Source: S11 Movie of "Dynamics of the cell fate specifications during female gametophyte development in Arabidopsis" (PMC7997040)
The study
The authors film Arabidopsis thaliana ovules cultured in vitro by spinning-disk confocal microscopy and sequence RNA from isolated female gametophyte cells, to ask when and how egg, synergid, central and antipodal cells acquire their fates.

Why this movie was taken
It follows an egg-cell gene reporter in a mutant. The ovule is myb98, lacking a transcription factor already known to be needed for synergid development. It carries CDR1-LIKE2pro::CDR1-LIKE2-mClover: an aspartyl protease fused to a fluorescent protein under its own promoter, used as an egg-cell marker. The signal is shown in grey, in one panel. Images every 10 min; printed clock in h:min from the onset of observation, 00:00 to 16:00. Scale bar 20 µm. Printed labels: EC, egg cell; SY, synergid cell. The text also cites this movie for the wild type, but the caption names only myb98 and the file appears to hold one recording.

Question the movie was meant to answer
In an ovule without MYB98, in which cells is this reporter seen, and does that change with time?

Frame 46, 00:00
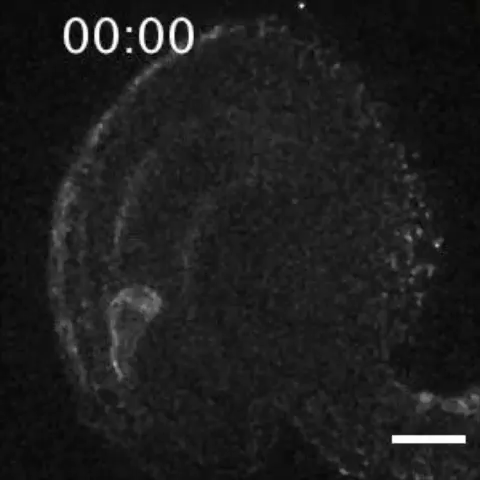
This is a living ovule, attached by its funiculus, with integuments enclosing the female gametophyte. Normally this embryo sac forms one egg cell, two synergids, a central cell and three antipodals from eight nuclei that share one cytoplasm until cellularization. The egg and synergids sit together at the micropylar end. The synergids attract the pollen tube, and the egg fuses with one sperm. MYB98 is a transcription factor that drives much of the synergid programme, including attractant peptides. The experiment asks whether synergids lacking it stay distinct or take on egg character, reported by the egg protease CDR1-LIKE2-mClover. The movie's own opening card reads CDR1L1, so the reporter could be the related CDR1-LIKE1; in the study's recordings that name no mutation, both are seen only in the egg.

At the start the gametophyte appears already cellularized, and the reporter is clearly on in one tapered cell near the micropyle, most likely the egg. Protein is concentrated in a cap at its chalazal end and a thin strip along one flank, around a dimmer interior. That fits a polarized egg, whose nucleus and most cytoplasm lie chalazally while a large vacuole fills the micropylar part, though the dim region could include an adjoining synergid. No second cell is convincingly positive, so egg identity looks restricted for now. The faint integument outline and specks are probably autofluorescence, and the weak lines further in probably mark the embryo sac boundary.

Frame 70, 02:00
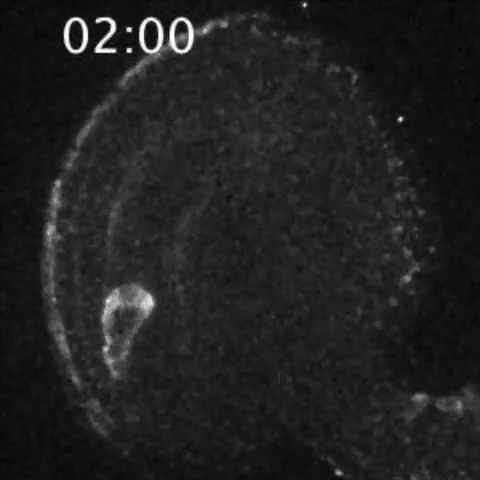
The egg cell probably keeps accumulating CDR1-LIKE2-mClover while its neighbours stay dark, so its egg programme appears still to be strengthening. The rise over the two hours is gradual and most evident in the chalazal cap, which gains about 60%. The ovule edge alongside the egg brightens by about 40% too, while the edge farther away does not and the tissue in general gains only about a tenth. A small tilt or focus shift therefore probably contributes part of the egg's gain, but not an overall rise in signal.

The protein now outlines the whole cell: the second flank, barely visible at the start, has filled in and meets the first at the narrow micropylar tip. This closed rim makes it more likely that the dim interior belongs to the egg itself, probably its large vacuole pressing a thin layer of cytoplasm against the cell surface, rather than to an adjoining synergid. The rim could equally hold protein in the ER or secreted to the cell boundary; this resolution cannot separate these.

No synergid is detectably positive, so loss of MYB98 has not yet produced visible ectopic expression.

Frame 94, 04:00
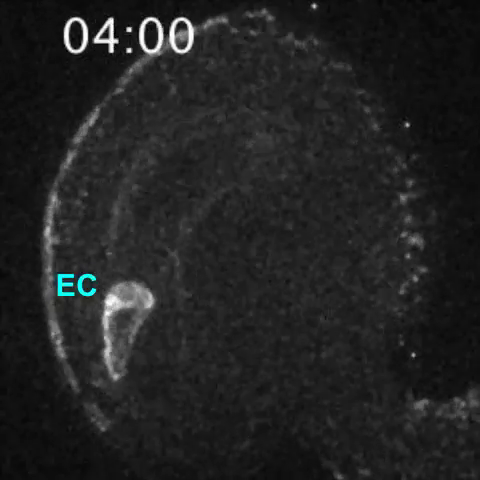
The egg cell holds its identity and its polarity, and it is still the only cell with detectable CDR1-LIKE2-mClover. The authors' EC label now confirms what the earlier notes inferred. Reporter brightness in the cap and rim varies from moment to moment with only a slight net gain, so accumulation seems slower than before, perhaps with synthesis approaching balance with turnover or secretion.

The egg's layout is easier to read. The chalazal cap is a rounded zone with a somewhat dimmer centre and brighter margins, including a clear border toward the dark interior. The centre is probably the nucleus, excluding a protease held in the surrounding ER and cytoplasm, though no nuclear marker tests this. The dark compartment below keeps its place, as a large vacuole would.

The neighbouring synergid positions remain dark, so four hours without visible ectopic expression shows that lacking MYB98 does not make every cell beside the egg express this marker from the outset.

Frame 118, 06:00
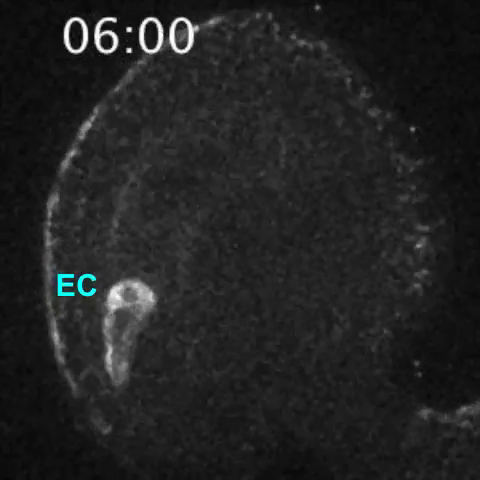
The egg cell remains the only cell clearly expressing CDR1-LIKE2-mClover, and the amount in its chalazal cap has levelled off: it peaks slightly at about 05:40 and is back near its 04:00 level by 06:00. The cell may still be growing, since its labelled length goes from about 28 to 30 µm. From 05:40 to 06:00 signal surrounds a small, round, sharply bounded dark centre, seen less sharply and briefly at 02:50. This strengthens the reading of a nucleus that excludes the protease while the surrounding ER and cytoplasm hold it, and wild-type-like eggs filmed with this reporter in the same study show the same round centre. A small vacuole would look similar, and the focal plane may simply pass closer to its middle now.

Toward the micropyle, the egg's dark compartment looks less empty: weak signal near the tip rises by about a quarter between 05:00 and 05:40, then partly falls back. Cytoplasm or strands crossing around the vacuole could do this, as could a slight change in optical section. Overlap with a weakly positive synergid is possible, but no separate cell outline supports it.

After six hours, losing MYB98 has still not produced convincing egg-marker expression in a synergid. If these cells do change fate, the reporter must follow later than in the egg.

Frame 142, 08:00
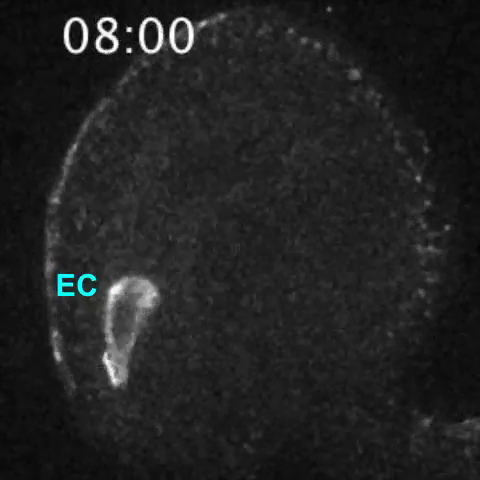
The egg cell is still the only clearly identified source of CDR1-LIKE2-mClover, but protein is now building up at its micropylar end as well as in the chalazal cap. From about 06:40 the narrow tip brightens, mainly along one flank, and this persists to 08:00. It now encloses a small compartment, set off from the main dark interior by a weakly labelled band, with a slight outward step in the flank. Cytoplasm or ER gathering below the vacuole could explain this, as could secreted protease collecting at the cell boundary. In the same study a CDR1-LIKE2 egg in an ovule with no mutation named also develops a waist with a small micropylar compartment, so this is probably part of the egg itself rather than an adjoining synergid switching on.

The egg also lengthens, its labelled outline going from about 30 to 32 µm, though the brighter tip may add to that. The dark interior now reaches further into the cap, which has become an arch thickest on one side, probably as the vacuole and cytoplasm shift. The round dark centre fades by 06:20, returns at 06:50 and is unclear afterwards, as a nucleus moving in and out of the optical section would do. Ectopic egg-marker expression is not yet established.

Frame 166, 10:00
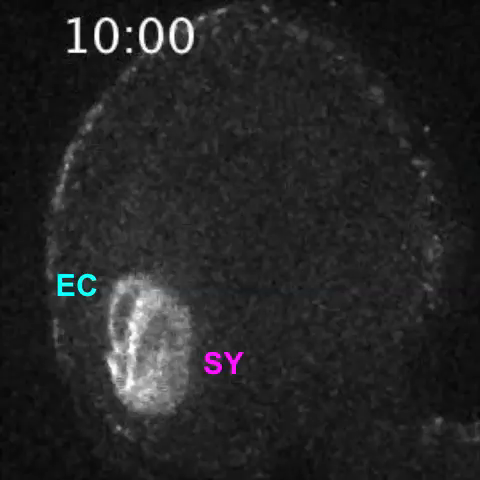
A synergid has now begun to accumulate the egg-cell protease, the first clear ectopic expression in this *myb98* ovule. CDR1-LIKE2-mClover first rises above background beside the egg at about 08:30 to 08:40, as a faint, nearly even haze. It outlines a rounded cell by 09:30 and then brightens sharply, roughly doubling every 20 to 30 minutes, to approach the egg's level at 10:00. Transcription probably began earlier still, since the protein must be made and its fluorophore must mature. The egg was already positive at 00:00, so the synergid follows at least eight and a half hours later. In the study's recordings that name no mutation, cells beside the egg stay dark for 19 to 27 hours. This suggests that MYB98, directly or indirectly, normally keeps egg genes off in an already separate synergid.

The synergid signal is diffuse and mottled, with no egg-like chalazal cap, and by 10:00 it is denser toward the micropyle; one marker does not show full conversion to an egg. The egg's cap is dimmer while its flank holds steady, and a focus shift may contribute, but focus alone poorly explains this stepwise rise. Protein transfer from the egg is not excluded. The newly positive cell lies opposite the earlier stepped flank, so that build-up was probably not its early expression. A second synergid is not resolved.

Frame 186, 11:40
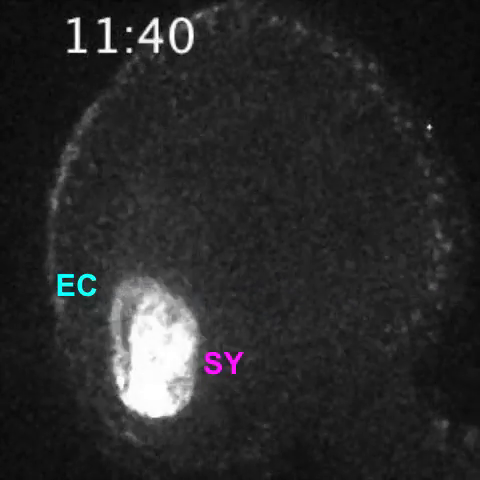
The synergid has gone from first expressing CDR1-LIKE2-mClover to holding more of it than the egg. By 11:00 its signal clearly exceeds the egg's, and by 11:40 about half of the cell is saturated, so the true level is underestimated. The surrounding ovule barely changes and the egg keeps its modest cap and rim, so this is strong cell-specific accumulation. Simple transfer from the egg now looks unlikely, because the recipient holds more than the egg visibly lost; active expression in the synergid is the better explanation.

The protein becomes most concentrated in the micropylar half, clearest at 10:30, then fills most of the cell as a mesh around small dark gaps, probably ER-rich cytoplasm between vacuoles. Wild-type synergids usually hold their nucleus and most cytoplasm micropylarly, opposite to the egg. This cell may therefore be making an egg protein while keeping synergid-like polarity, which would be partial conversion. A second synergid overlapping in depth cannot be excluded.

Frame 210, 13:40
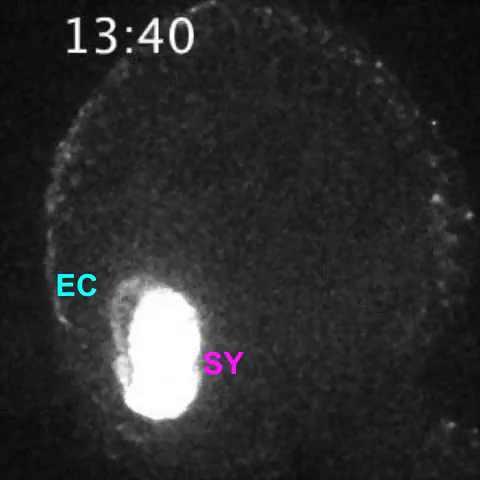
The synergid keeps piling up CDR1-LIKE2-mClover until almost its whole profile is saturated, so ectopic expression is sustained rather than a brief pulse. The micropylar half and core fill first, at about 12:00 to 12:20, and the chalazal end and outer side follow by 13:00. Saturation now hides the vacuolar gaps, so neither the current rate of synthesis nor synergid-like polarity can be judged.

The egg keeps its reporter: its flank stays about as bright as at 11:40, its cap dips by about a fifth toward 13:20 and then recovers, and a small labelled compartment persists near its micropylar end. The egg therefore looks fainter mainly by contrast with the synergid. Glare from that cell could hide a modest loss, so steady synthesis in the egg is not shown.

Until 12:40 a dimmer band runs along the synergid's outer side, joining the egg's cap. It may be egg cytoplasm overlapping in depth, the synergid's own periphery or a second synergid; saturation then obscures it, leaving the number of converted cells unresolved.

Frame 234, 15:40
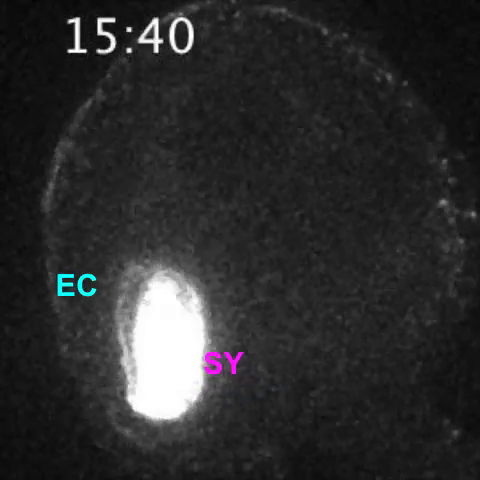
The synergid holds its very high CDR1-LIKE2-mClover load, so ectopic expression has now lasted more than six hours. Most of the cell stays saturated, hiding whether synthesis is still rising or has levelled off.

From about 15:10 its chalazal end drops below saturation, first on the outer side, and by 15:40 shows a mottled, dimmer zone above a solidly filled micropylar body. A vacuole enlarging chalazally would do this and would fit the synergid-like polarity suspected earlier. A similar patch on the outer side at 14:10 came and went, however, so shifting cytoplasm, a focus shift, or overlap with the egg's cap or a second synergid could also explain it.

The egg persists as a thin labelled cap and flank. Its flank does not fade, and its cap holds until 15:20 and is dimmer only at 15:40, too briefly to count as loss, so the synergid's change has not visibly cost the egg its reporter. Its small micropylar compartment has flattened into the narrow flank, suggesting shifting cytoplasm or optical section rather than another cell switching on.

The central cell and antipodal regions show no clear expression, so the late gain remains confined to the egg apparatus.

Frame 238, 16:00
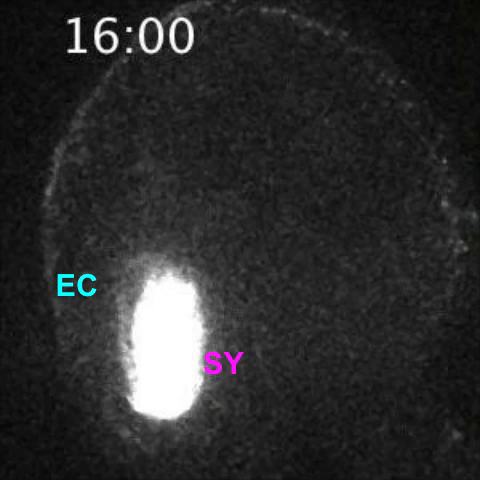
The synergid ends the recording still loaded with CDR1-LIKE2-mClover, over six hours after it first became clearly positive, with no sign of the egg gene being shut off again. Its dimmer chalazal zone becomes a thin, smooth arch over the saturated body at 15:50, then is largely lost at 16:00, when the whole image is grainier. No dark space grows there, so the enlarging vacuole suggested at 15:40 is now less likely than a peripheral layer of cytoplasm or an overlapping cell.

The egg remains as a faint flank and cap; their blurring at 16:00 is probably optical, so it does not show loss of protein.

Overall, without MYB98 the reporter is first confined to the egg, then accumulates strongly in at least one synergid. This fits MYB98 helping to maintain synergid identity after it is set, since in the study's recordings that name no mutation the reporter stays in the egg. More *myb98* ovules and several markers in the same cell are needed to show true conversion.

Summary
In the embryo sac, sister nuclei become cells with different fates: the egg will be fertilized, while the neighbouring synergids attract pollen tubes, a programme driven largely by MYB98. In this *myb98* ovule, the egg alone clearly carries CDR1-LIKE2-mClover at 00:00. Its signal is higher by 02:00–04:00, concentrated in a chalazal cap and a thin rim around a dark compartment, probably its vacuole, and its labelled outline lengthens from about 27 µm at 02:00 to 32 µm at 08:00. Neighbouring cells stay dark until about 08:30. A synergid then becomes faintly positive, is outlined by 09:30 and approaches the egg's level at 10:00. It surpasses the egg by 11:00, saturates almost throughout by 13:40 and remains loaded at 16:00, while the egg persists as a much dimmer cap and flank beside it. The likeliest explanation is late, strong expression of an egg gene in a cell that was already separate. This would fit MYB98 helping to maintain synergid identity, directly or indirectly, after the cells form.

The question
Without MYB98, the reporter is first seen only in the egg, then also in at least one synergid, so its pattern changes with time. Egg-only expression is clear at 00:00 and 04:00; the synergid is positive at 10:00, far exceeds the egg by 13:40 and stays bright to 16:00. No clear signal appears in the central cell or antipodals. For this ovule the answer is clear on the order of expression, but partial on how many synergids respond, because the second is never resolved and saturation hides overlap. The study's recordings that name no mutation show CDR1-LIKE2 in the egg alone for 27 hours and CDR1-LIKE1 for about 19, which supports dependence on MYB98. The comparison holds for either reporter, which matters because this movie's opening card reads CDR1L1 while its caption says CDR1-LIKE2. One marker in one mutant ovule still cannot establish how regular the change is, or full conversion to an egg.

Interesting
The synergid ends with far more reporter than the egg. It may lack the egg's restraint on this gene, or secrete or degrade the protease more slowly. The excess is certain, its cause unknown. A promoter-only nuclear reporter, plus photoconversion to measure turnover, imaged without saturation, would separate these.

The synergid's signal starts as a nearly even haze and then becomes densest in its micropylar half, from about 10:00 to 10:40, whereas the egg's is chalazal. Egg-gene expression may be separable from egg polarity. Confidence is low to moderate, since saturation and overlap hide later layout. Nuclear, vacuolar and further egg markers in three dimensions would test this.

The egg's cap dims by about a quarter from 09:10, as the synergid's signal rises, but its flank shows no lasting loss and the cap varies without a steady decline afterwards. A converting neighbour might dampen the egg's programme slightly, but focus drift, bleaching or normal turnover could explain the dip equally well, and glare from the synergid could hide a larger loss; confidence is low. Volumetric measurements in many *myb98* ovules, with and without converting synergids, and ablation of the synergid, would test whether the two changes are linked.

